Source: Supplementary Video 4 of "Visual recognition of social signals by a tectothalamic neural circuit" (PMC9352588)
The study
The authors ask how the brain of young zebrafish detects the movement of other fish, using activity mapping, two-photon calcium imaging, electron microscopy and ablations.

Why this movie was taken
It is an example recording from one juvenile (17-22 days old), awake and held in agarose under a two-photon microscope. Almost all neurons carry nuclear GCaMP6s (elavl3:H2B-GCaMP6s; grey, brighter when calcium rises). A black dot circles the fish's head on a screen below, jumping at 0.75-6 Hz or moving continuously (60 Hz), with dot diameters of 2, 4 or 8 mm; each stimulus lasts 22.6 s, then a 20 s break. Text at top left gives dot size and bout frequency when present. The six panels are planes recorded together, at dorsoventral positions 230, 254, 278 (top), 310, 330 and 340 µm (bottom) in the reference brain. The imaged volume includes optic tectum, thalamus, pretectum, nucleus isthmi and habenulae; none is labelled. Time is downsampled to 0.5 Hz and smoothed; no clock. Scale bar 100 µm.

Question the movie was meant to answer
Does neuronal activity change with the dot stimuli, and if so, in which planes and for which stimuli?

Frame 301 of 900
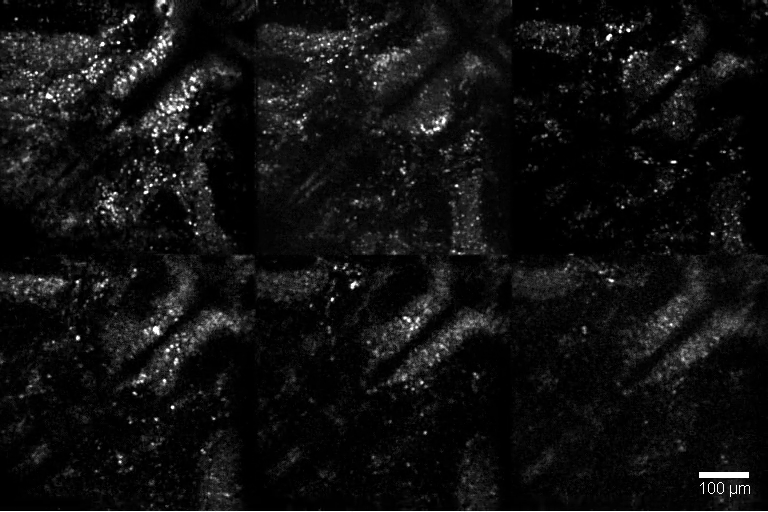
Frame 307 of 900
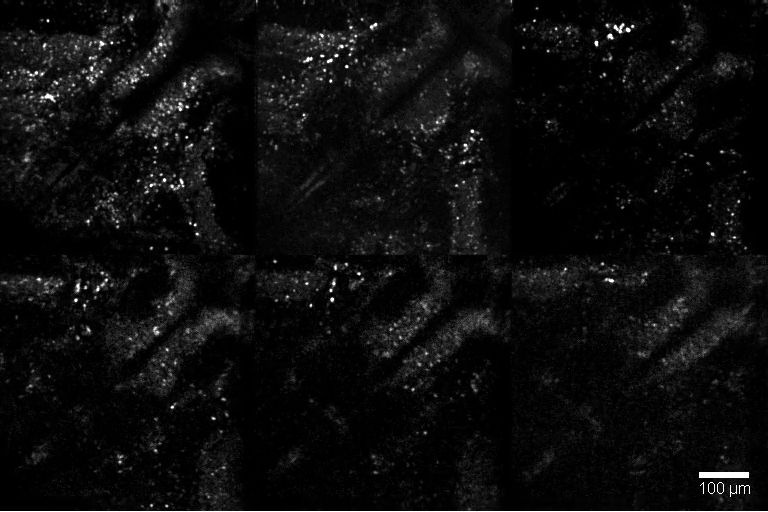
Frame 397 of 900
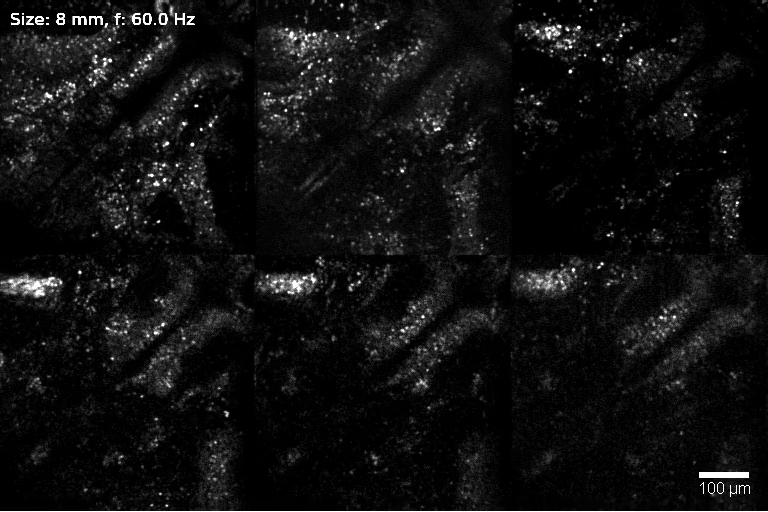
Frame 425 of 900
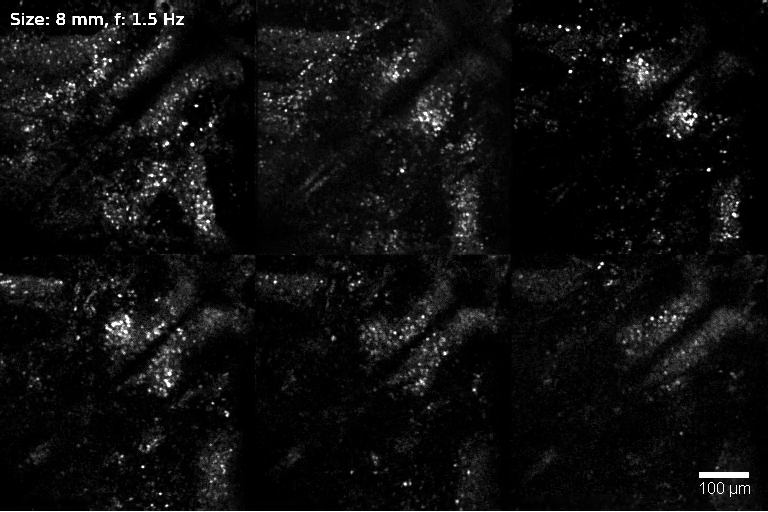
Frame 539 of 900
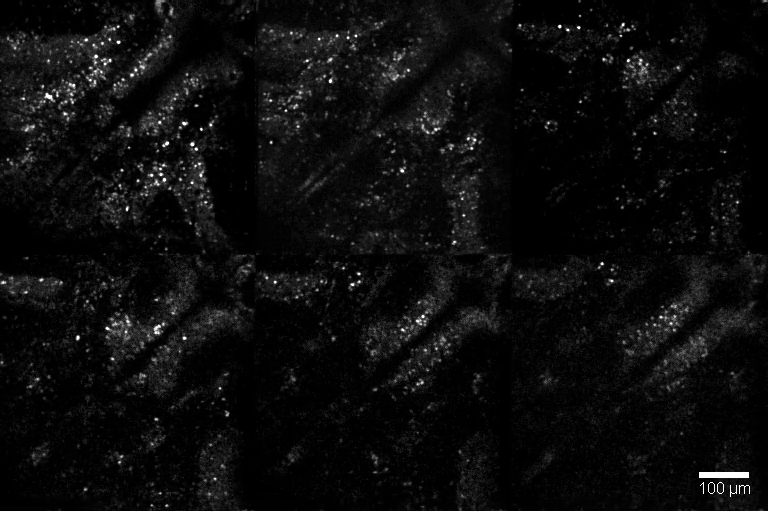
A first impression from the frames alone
Delayed start-up clusters occupy a band segment different from the one dots usually drive. Seen: very bright sparse nuclei appear at the inner band ends at 307-308 and again at 607, several seconds after the midline burst. At 230 µm the active patch at 607 is the end next to the pocket, whereas dots at 231, 488, 642 and 873 light a patch farther along the same band. Inference: since the dot is on a screen below, the other segment may represent visual space the dots do not cover, for example the upper or frontal field illuminated by the scanning laser. Alternatively it is pretectal or a motor-related ensemble recruited by a startle or orienting attempt. The delay suggests a relay or a behavioural event rather than a direct flash response.

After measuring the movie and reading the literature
Slow, dot-insensitive cells brighten when recordings start
In one young zebrafish, 74 of 2,011 measured nuclei brightened slowly at two or more of three recording starts, peaking about 8-12 seconds in, and none of them belonged to the cells reliably driven by moving dots; the claimed switch to another part of the same cell band occurred at only one of three starts.

What cannot be tested comes first: the movie has no eye or tail record, no scan-only or screen-only control, no elevated stimulus and no atlas registration. Cause and anatomy are therefore inference.

The movie joins three ten-minute recordings starting at frames 1, 301 and 601. At each start, midline cells flash in the first frame and fade within 8-10 s time constants. A second group is slower: 74 of 2,011 nuclei peak late at two or more of three starts, mostly 8-12 s in. Chance triplets of times reach 74 in 0.3% of draws, and maps over all nuclei correlate across starts at 0.45-0.62 against a surrogate 99th percentile of 0.42, though the surrogate maximum is higher, 0.73. Image shift and general brightness do not explain it, and 54 equally bright onset cells peak at once, so indicator slowness alone does not either.

'Delayed start' is too strong. The median slow cell is already at 37% of peak in the first frame; a drive of about 6-8 s beginning near scan onset suffices.

The headline claim of a different band segment holds at one of three starts. The 230 um band end averages -0.05, -0.14 and 0.73, and it brightens more with dots at frame 247 (0.91). In deeper planes the band-end averages are mixed: late at three of three starts at 278 um, two of three at 310 um and on the right at 254 um, inconsistent at 330 um, and at none on the left at 254 um.

What survives is cell identity. None of the 74 is among the 235-240 reliable dot cells, with about nine expected. They are not wholly silent: 48 of 74 reach half their start-up amplitude in at least one of 33 dot trials. They are also not one nucleus: 32 lie near band ends, 42 elsewhere, with no significant mirror symmetry.

The best explanation, about 60%, is a sustained response to the light change when scanning or the screen starts. A behavioural or arousal event is the main rival, as pretectal hunting cells show weak spot responses. Uncovered visual space is not supported for the segment it was proposed for.

The source material I saw does not report start-up activity (Fig. 2, Extended Data Figs 3-5 and 8, Methods); Fig. 4 was not opened. The nearest known work describes transient and sustained light responses in larval thalamus and habenula. This is a modest new case of a known kind, in one fish, and a caution about recording starts.

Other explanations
1. Behavioural or arousal event triggered by scan start, about 25%. For: distributed ensemble, partial recruitment at 475-479 and 701-707 (28-41% of the 32 core cells), variable extra recruitment at 601. Against: similar time course at 3 of 3 starts; weak map match at those events (r 0.08-0.29). Untested: no eye or tail video.
2. Visual space the dots do not cover, about 5% as stated: the 230 um segment joins 1 of 3 starts and brightens with dots. Elevation tuning of the separate slow cells is untested.
3. Relay from the midline burst: not resolvable at 4 s sampling; the 8-12 s peak and early rise favour a sustained drive. About 5% as the whole account.
4. Indicator kinetics alone, about 3%: 54 brightness-matched onset cells peak in the first frame, but slow clearance may exaggerate the delay.
5. Focus settling, splice or smoothing, about 2%: no shift, no matching general change; axial drift in single cells was not tested directly.
6. Laser heating: unlikely, since the signal decays while scanning continues; not tested.

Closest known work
Nearest: PMC5670518 (opened, passages): larval two-photon imaging with transient and sustained light ON/OFF responses in anterior thalamus and habenula. Same: immediate and sustained response classes. Differs: larvae, controlled LED light. Left as new here: only that in one juvenile a distributed slow group at recording start excludes the reliable dot cells (0 of 74).
PMC10014075 (opened, passages): luminance-change neurons in tectum, pretectum, thalamus; differs: dimming, larvae.
PMC6783268 (opened, passages): pretectal cells anterior to the tectum, active at eye convergence with weak spot responses; supports the behavioural rival; not tied to scan start.
PMC6261574 (opened, passages): larvae avoid 860 nm but not 960 nm light, cites adult sensitivity up to about 910 nm; makes laser perception plausible, no neural data; the functional-imaging wavelength was not found in the Methods passage read.
PMC5875565 (opened, passages): late-stage larval tectal imaging, nothing on scan start in passages.
PMC11022313 (not opened; abstract): habenula light onset/offset responses.

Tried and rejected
Different band segment as a general rule: 1 of 3 starts, and brightens with dots. Mirror symmetry of cells: not significant (p=0.41), although the 254 um clusters look paired by eye. First any-trial dot test (72 of 74 cells) included label windows at 289 and 589 that run into the next start; redone without them (48 of 74). MAD selection disfavours dot cells, so repeated with raw dF/F. Relay by latency order: not resolvable at 4 s sampling. Not run: leave-one-start-out selection, axial-drift test.

